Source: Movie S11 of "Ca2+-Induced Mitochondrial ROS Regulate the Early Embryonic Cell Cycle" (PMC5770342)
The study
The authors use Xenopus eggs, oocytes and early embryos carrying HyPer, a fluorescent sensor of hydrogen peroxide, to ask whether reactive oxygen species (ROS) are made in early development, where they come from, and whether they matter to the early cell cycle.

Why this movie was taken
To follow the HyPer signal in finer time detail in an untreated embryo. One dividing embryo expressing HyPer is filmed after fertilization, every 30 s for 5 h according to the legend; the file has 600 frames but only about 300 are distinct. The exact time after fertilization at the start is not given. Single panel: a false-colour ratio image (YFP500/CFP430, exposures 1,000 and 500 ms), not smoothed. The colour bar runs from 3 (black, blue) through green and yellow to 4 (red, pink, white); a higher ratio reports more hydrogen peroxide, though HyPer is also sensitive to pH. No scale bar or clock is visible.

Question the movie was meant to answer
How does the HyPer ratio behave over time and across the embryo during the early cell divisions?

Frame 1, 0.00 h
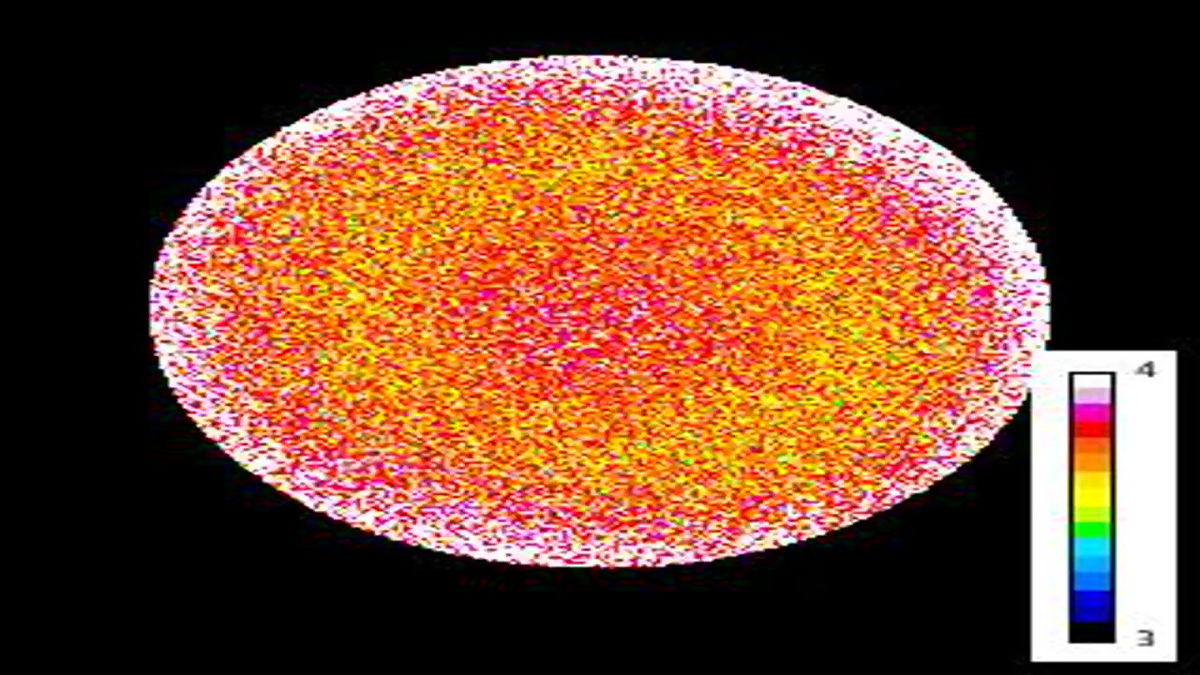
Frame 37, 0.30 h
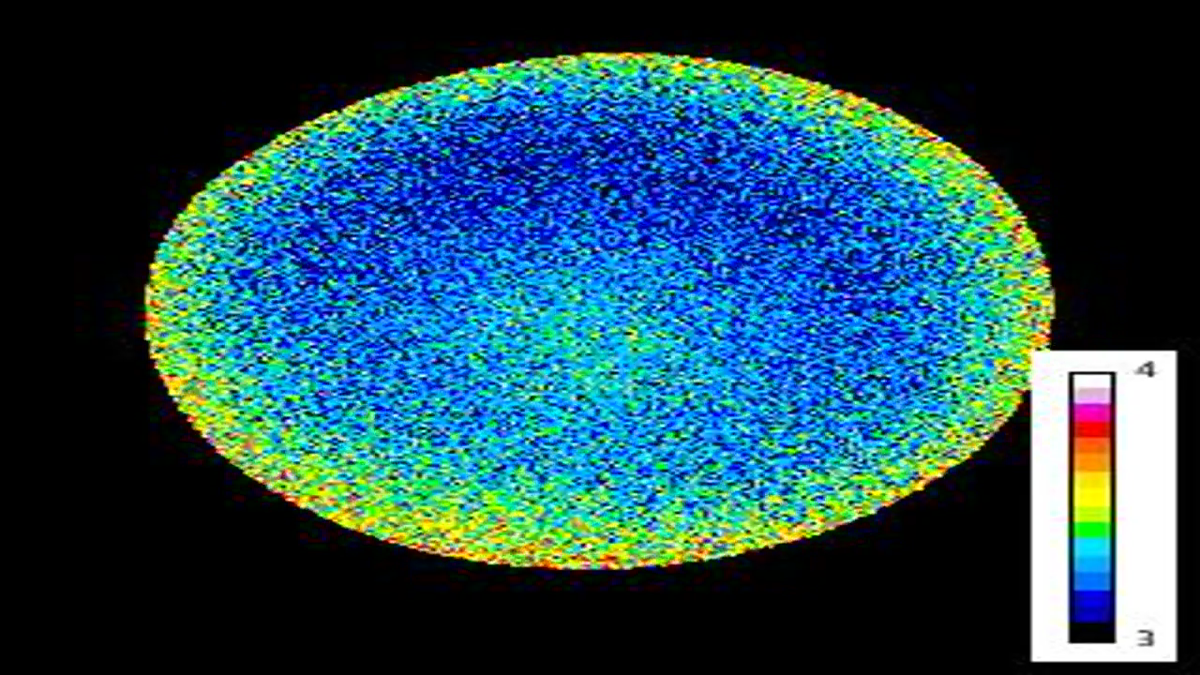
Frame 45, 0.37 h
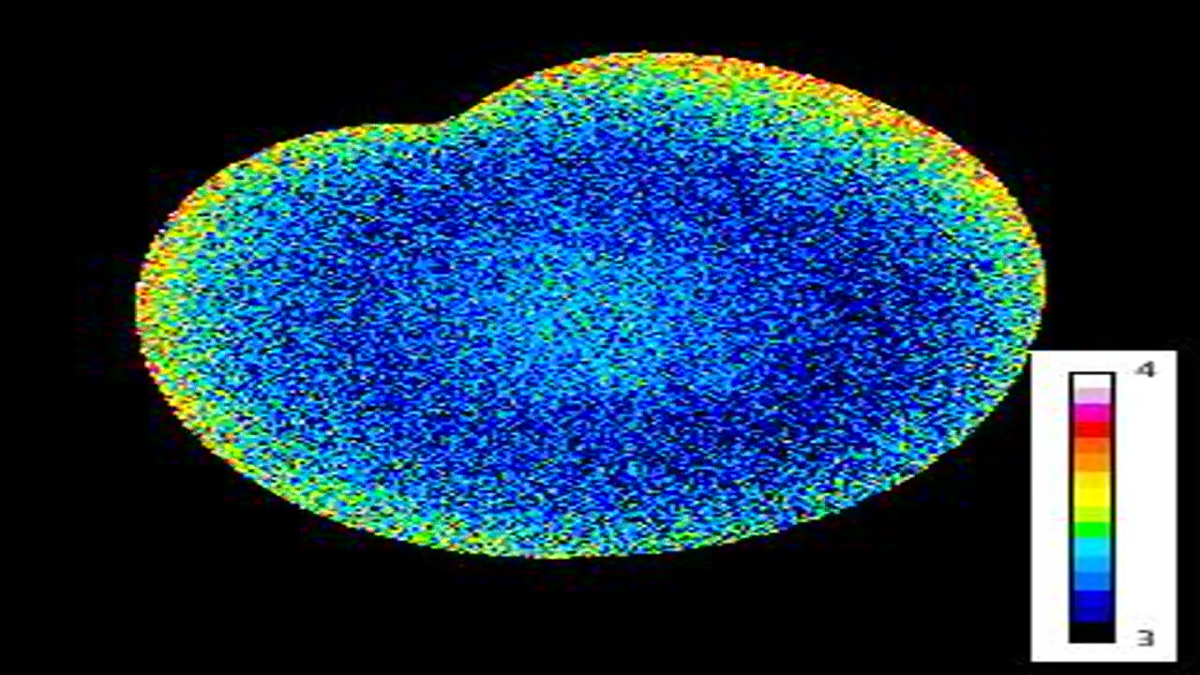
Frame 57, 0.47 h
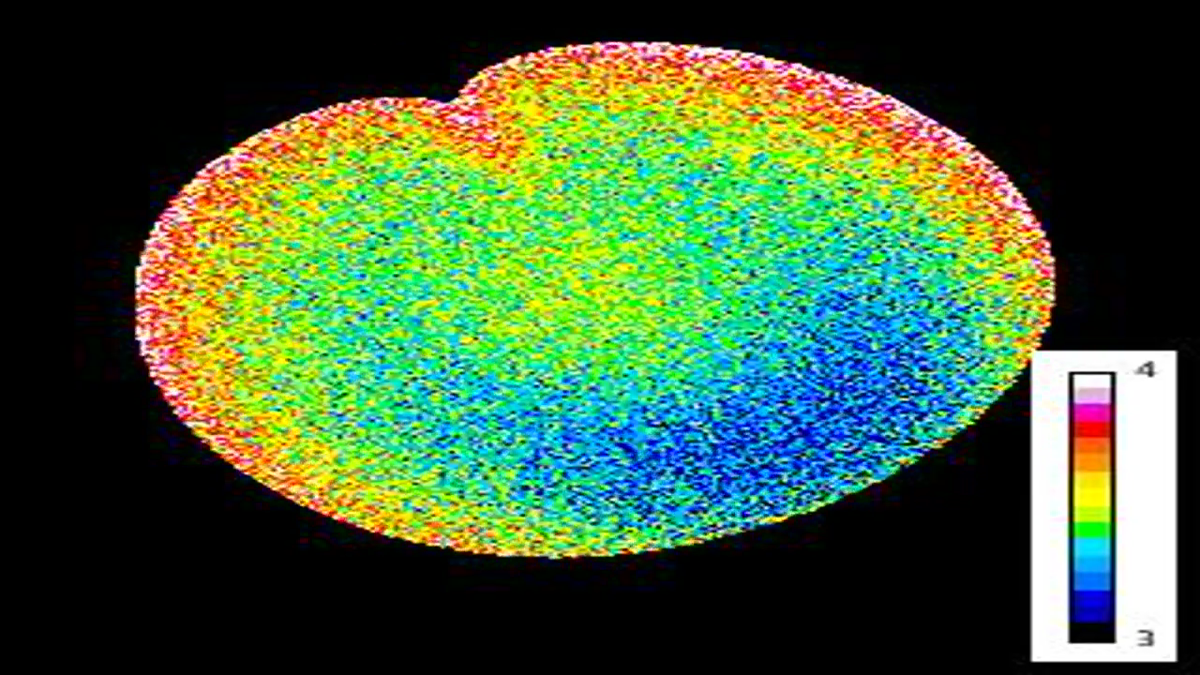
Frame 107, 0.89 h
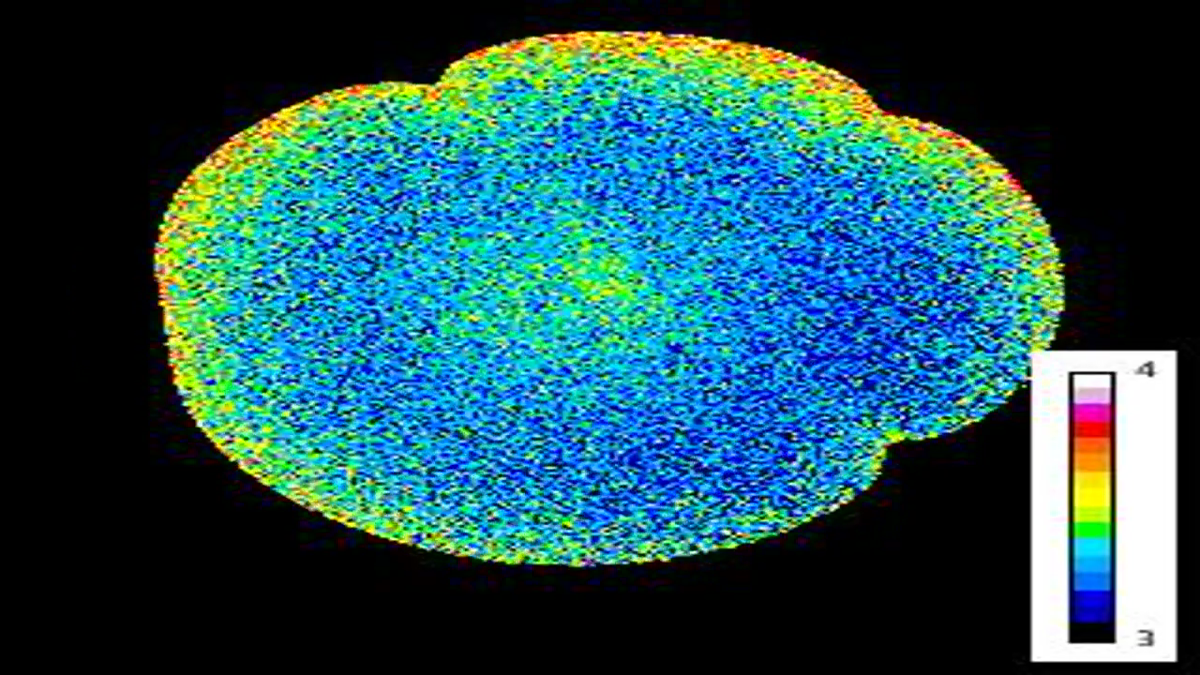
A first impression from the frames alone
HyPer ratio oscillates once per cleavage, falling before furrowing and recovering as furrows ingress. Seen: about ten lows in 5 h (near 0.30-0.37, 0.85, 1.30, 1.86, 2.34, 2.85, 3.43, 3.95, 4.5 and 5.00 h), roughly every half hour. New notches follow each early low (0.37, 0.89, 1.42, 1.89-1.96 and 2.42 h). A first fall is already under way before any furrow is visible, so furrowing cannot start it. Established: frog embryos have Cdk1 oscillations and small cell-cycle pH oscillations, and HyPer responds to both peroxide and pH. Inference: a cytoplasmic cell-cycle state modulates peroxide balance or pH. The swing is only about 0.2-0.35 ratio units on a base of about 3.3, so a modest pH cycle could account for part or all of it.

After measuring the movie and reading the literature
Frog embryo peroxide sensor cycles with each division
In two of two dividing frog embryos measured in detail the peroxide-sensor signal falls and recovers about every half hour in step with cell division, which is what the source paper already reports and plots.

The tests that would settle cause come first, because they could not be run: no movie here blocks the cell cycle, furrowing or mitochondria, and none shows SypHer or Cdk1. What follows is seen in two embryos; the mechanism is inferred.

Frog cleavage cycles last about half an hour, and the HyPer ratio dips once per cycle. Decoding the colour bar of this movie gives nine lows (not ten), 28.5-32 min apart and 35 min at the end. The swing is 0.22-0.34 for seven cycles, then 0.17 and 0.07, against 0.011 frame noise. Movie S10 repeats the rhythm with seven lows and a 30.8 min period. S1 and S9 cannot resolve it.

Timing against division holds with a correction. In this movie 23 of 32 new notches appear within 5 min of a low, 9 of 9 lows have at least one, and the mean lag is about 2.5 min after the low. But 7 of 32 come slightly before the whole-surface low, including the first furrow. The fall begins before furrowing; the low itself coincides with it. The fall also starts before the first furrow in S10, yet the same detector found no phase preference across later S10 cycles (12 onsets, R 0.02), so cycle-by-cycle timing rests on one embryo plus the paper's own Fig 7F.

One check went against my first reading: outline area co-varies with the ratio in mid-movie (r 0.70 and 0.88), though weakly early and late. Fixed interior and core masks keep the swing, so area change alone is an unlikely cause, but a shape contribution is not excluded.

The paper already says all this. Its abstract reports ROS oscillating with each division, Fig 7F plots it, Fig 7G gives the SypHer control, and this movie is titled 'another example'. The authors judge SypHer flat. By eye its traces wander by a relative amount similar to the HyPer swing in 2-4 embryos, so a pH share stays plausible. The paper's calibration, 3.5% for 0.05 pH units, makes pH alone less likely, since about 0.11 units would be needed (my arithmetic).

A smooth phase gradient of about 6 min crosses both embryos. I did not find it in the paper; it may be the known metachronous cell-cycle state or geometry.

The finding is real and already the source paper's headline, so it scores low.

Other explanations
1. Cytoplasmic pH explains all of it (about 0.2; some share about 0.5). For: HyPer is pH-sensitive; frog cleavage pH cycles are recalled from older literature, unverified here. The SypHer traces wander by roughly 0.1 on 1.05 by eye, similar in relative size to the HyPer swing, in n = 2-4 nuclear-transplant embryos with no spectral test. Against: the paper links a 3.5% SypHer change to 0.05 pH units, so an 8% swing needs about 0.11 units if that slope applies (my arithmetic); the authors report no SypHer cycle.
2. Shape or rounding changes drive the ratio (about 0.07, raised after the check). For: outline area co-varies with the ratio, r up to 0.88 in mid-movie. Against: r is only 0.32 and 0.15 early and late; fixed interior and core masks keep the swing; area varies 0.9% SD; ratio imaging corrects most path-length effects. Both may follow the cell cycle. Furrow ingression itself cannot start the first fall, which is under way before any furrow in 2 of 2 embryos.
3. Display, focus or splice artefact (about 0.02). Against: smooth cycle on two colour scales, little clipping, no duplicates. A wavelength-dependent change in tissue optics is not excluded; the YFP control covers 500 nm only.

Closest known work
Nearest: PMC5770342 (source, opened). Same observation, same movie, same sensor, plus the YFP and SypHer controls. What is left beyond it is a finer measurement only (nine lows, amplitude decline, notch timing, phase gradient).
PMC3921120 (abstract seen in search, not opened): Xenopus first cycle about 85 min, then about 30 min clock-like cycles; no redox.
PMC5636809 (opened by keyword): starfish Cdk1 gradient and surface contraction waves, and metachronous Xenopus cell-cycle state; no redox measurement in the passages returned.
PMC13664621 (opened by keyword): review saying ROS oscillate through the cell cycle; no frog case in the passages returned.
PMC3681939 and PMC4227238 (opened by keyword): egg pH and mitosis or activation; no frog cleavage pH cycle in the passages returned.

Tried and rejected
My first statement that outline area does not follow the ratio was by eye and wrong: r reaches 0.88 in mid-movie; area as the sole cause is argued against by fixed masks. The notch detector in S10 gave 12 onsets with no phase preference (R 0.02); it was not validated on that darker movie, whose outline is less clean, so per-cycle furrow timing is unconfirmed there. By eye the second-round notch in S10 is clear at frame 237, about 10 min after the low at frame 217. Duplicated frames and clipping as causes: rejected. S9 (one recovery after inhibitors, coarse, smoothed) as a negative: not a test. S1: the known cycle was not resolved. Open-access searches for the classic frog cleavage pH papers found none. One script gave no output and was replaced.

